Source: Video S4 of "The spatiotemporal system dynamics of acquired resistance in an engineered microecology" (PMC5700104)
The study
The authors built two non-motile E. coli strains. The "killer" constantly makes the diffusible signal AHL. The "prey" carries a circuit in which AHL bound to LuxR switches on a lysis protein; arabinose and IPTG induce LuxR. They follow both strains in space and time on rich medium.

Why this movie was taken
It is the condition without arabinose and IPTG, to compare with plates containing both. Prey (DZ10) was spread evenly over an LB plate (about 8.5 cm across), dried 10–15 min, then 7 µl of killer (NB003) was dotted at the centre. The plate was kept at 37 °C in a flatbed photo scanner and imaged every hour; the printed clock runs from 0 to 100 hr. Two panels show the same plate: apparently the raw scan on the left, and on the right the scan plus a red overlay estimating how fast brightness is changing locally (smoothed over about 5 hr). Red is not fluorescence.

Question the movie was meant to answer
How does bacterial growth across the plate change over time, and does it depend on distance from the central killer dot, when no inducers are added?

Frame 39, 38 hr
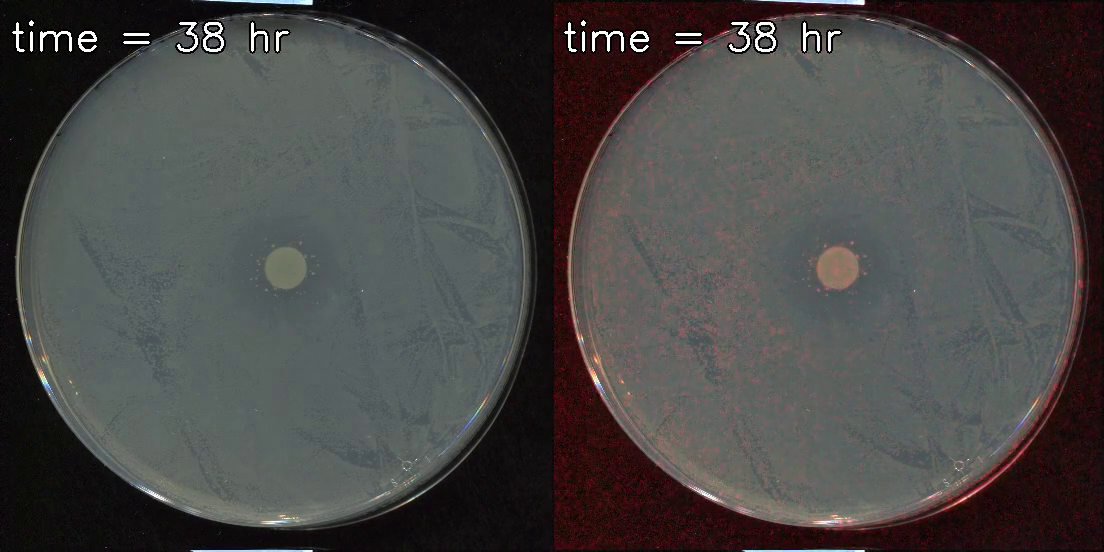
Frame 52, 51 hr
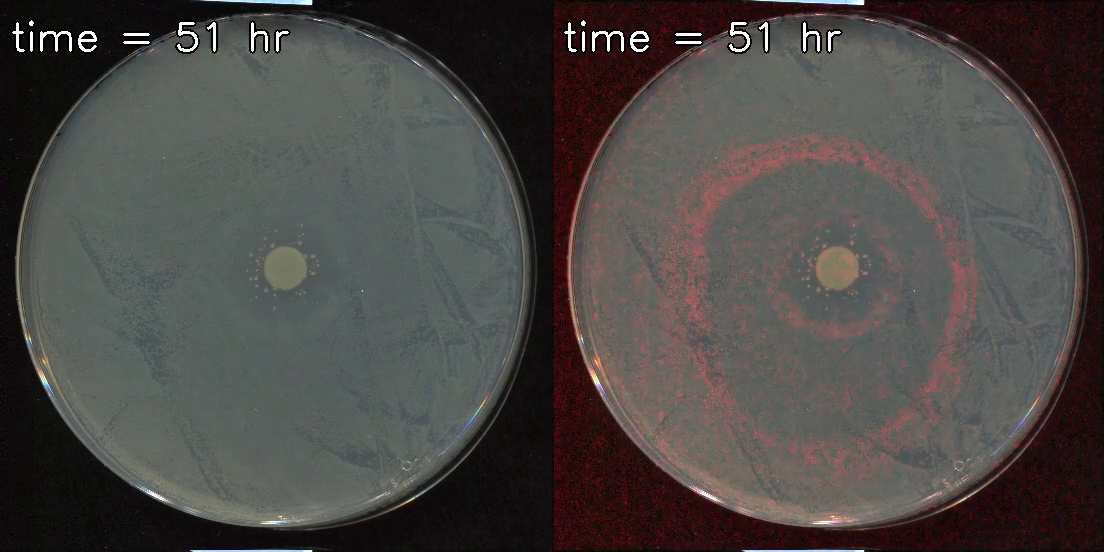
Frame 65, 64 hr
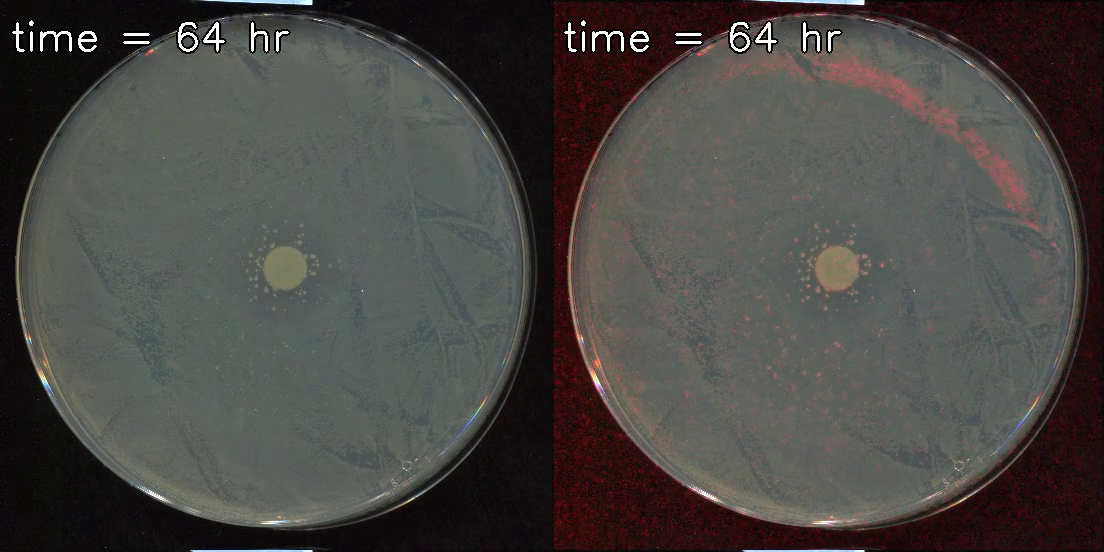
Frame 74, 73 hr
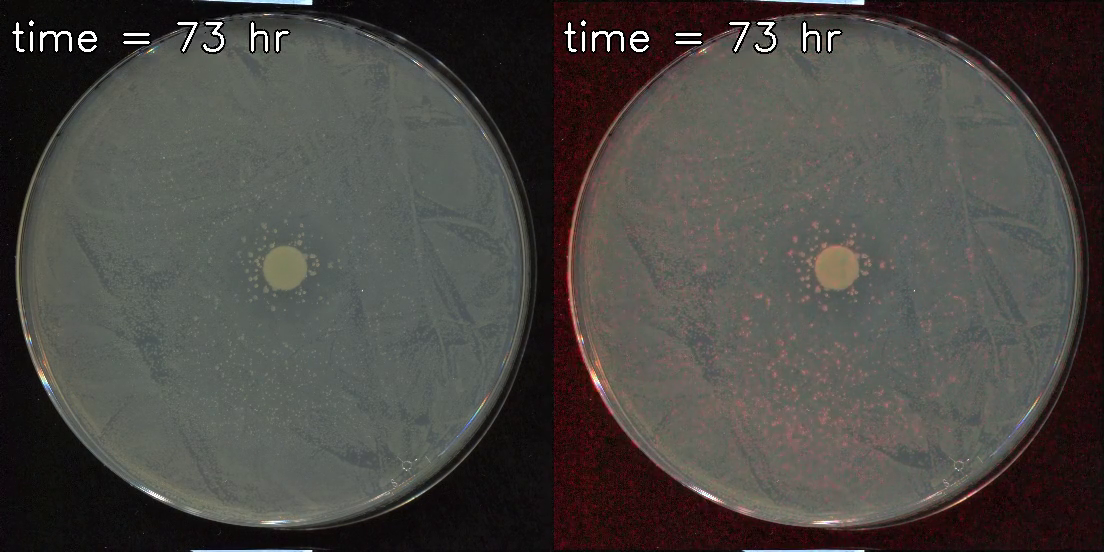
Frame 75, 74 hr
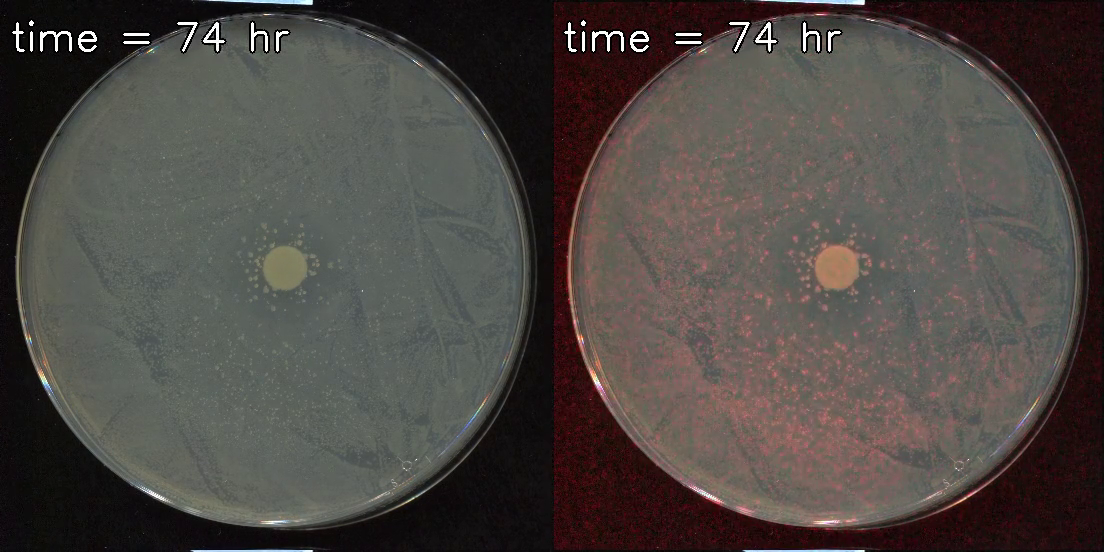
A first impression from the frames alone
A second inner ring brightens, first on one side and then the other, as a delayed echo of the wave. Seen: a faint arc appears by 48–49 hr on the side where the wave began, strengthens by 51 hr, and is strongest on the opposite side at 54 hr, then fades by about 57 hr. Its radius changes little. My earlier raw readings showed brightening here, while the outer front dims. The order around the dot repeats the wave's own lopsided order with a lag of roughly 9 hr. Inference: the wave may set off a timed local response, such as survivors growing on released nutrients. Its confinement to one narrow annulus is unexplained and suggests that only prey with a particular growth history can respond.

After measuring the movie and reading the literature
Lawn re-brightens eight hours behind a dimming wave
On one plate, about eight hours after an outward wave dimmed a bacterial lawn, a ring at the inner edge of the dimmed area brightened again, first on the side where the wave had started, but whether the wave caused this is untested.

The ring is real, but the wave has not been shown to cause it. The paper's red overlay is the absolute rate of change, so growth and death look alike. In the untouched panel the outer front dims and the inner ring brightens. Ten to twelve millimetres from the killer the lawn loses about two grey levels and regains them within about five hours, in 97% of ring pixels. A simulated single front passed through the authors' filter gives no second peak.

The order is as described, on this one plate. Dimming runs from 39 hr below the dot to 43-44 hr above it, and the rebound from 47.5 to 51.5 hr, a lag of 7.7 +/- 0.8 hr. Both are single smooth lobes; once the lobe is removed the sector correlation falls to 0.40. That is one matched asymmetry, not eighteen. First-growth timing does not explain it, but unseen AHL or nutrient gradients could. Three other plates gave weak angular correlations, with waves too symmetric for a fair test.

The position generalises better. Among blocks that clearly dimmed, rapid recovery occurred in 30 of 49 at the rim of this plate but 69 of 653 far out. The same preference appears on four of four other killer plates, for example 104 of 155 against 42 of 607 in S14. On the single prey-only plate, with an equally deep wave, only 30 of 872 recovered. The zone roughly matches where the killer had delayed the lawn, though in this plate only 8 of 12 sectors agree, and S12 does not fit well.

Against a trigger: near the killers on those four plates, 243 of 565 blocks that hardly dimmed brightened anyway. The simplest reading is late growth where the killer left the medium less exhausted. That is inference, since no cells were counted, and the gain has little blue, so pigment or optical change stays live. Visible resistant colonies are unlikely, because the shift is near-uniform.

The authors print the arc in Fig. 2A and Fig. S2 but describe one outward 'ring of death' followed by colonies. The nearest other paper opened, on growth zones inside an E. coli inhibition zone, has no wave or timing. What is left as new is modest: the sign, preferred position and delay of the recovery. Viable counts at 46, 52 and 58 hr, and a plate with the wave started off-centre, would decide growth and trigger.

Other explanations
(1) Discrete resistant colonies, the paper's account of what follows the wave. FOR: colonies appear around the dot and across the plate. AGAINST: the ring gain is a near-uniform shift (5th-95th percentile +0.33 to +3.78), whereas late colony growth is skewed (-0.67 to +5.22). Unresolved microcolonies remain possible. About 15%, included within the 60% for growth. (2) Optical or pigment change without growth (debris, mCherry, cell shape, drying). FOR: red/green-weighted colour. AGAINST: only 3% of equally dimmed blocks in S5 rebound. One prey-only plate. About 35%. (3) Shared cause: a radial and angular gradient (AHL, nutrient, inoculum) sets both clocks. FOR: one smooth lobe; residual r only 0.40; gains without loss on four plates. AGAINST: first-growth time varies just 13.2-13.9 hr, correlates only 0.33/0.41 with dimming/echo, and controlling for it leaves r = 0.91; lawn density 0.05/0.10. AHL and nutrient not measurable. About as likely as not; compatible with growth. (4) Scanner, registration or filter artefact: inner and outer annuli move oppositely at once, filter simulation. Under 3%.

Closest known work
PMC5700104 (source, opened): prints the arc and describes the wave and later colonies; left over are the sign (re-brightening), its preference for the inner rim, and the 8-hr delay. PMC8389023 (opened, passages): bands of E. coli growth inside an inhibition zone, called persisters, not resistant mutants; same in having an annular growth band around a diffusing inhibitor; differs as endpoint images without wave or timing. PMC7372221 (opened, keyword search only, no matching passage): mass lysis in E. coli warfare; no regrowth ring found. PMC13234324 (not opened, abstract snippet): E. coli grows on its own necromass; no spatial pattern. Seven searches over open PubMed Central titles/abstracts found no match; weak evidence of absence.

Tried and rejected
Filter artefact and illumination step rejected. First kymographs of other plates were contaminated by the burned-in overlay; it leaves G and B almost untouched, so G+B was used. Strict confinement rejected. Wave passage as a necessary condition for later brightening: rejected on S12, S14-S16. Angular echo on S14-S16: weak correlations, inconclusive. First-growth timing as source of the angular order: not supported. Visible colonies as source of the ring: not supported. Angular timing beyond r 80 px unusable.

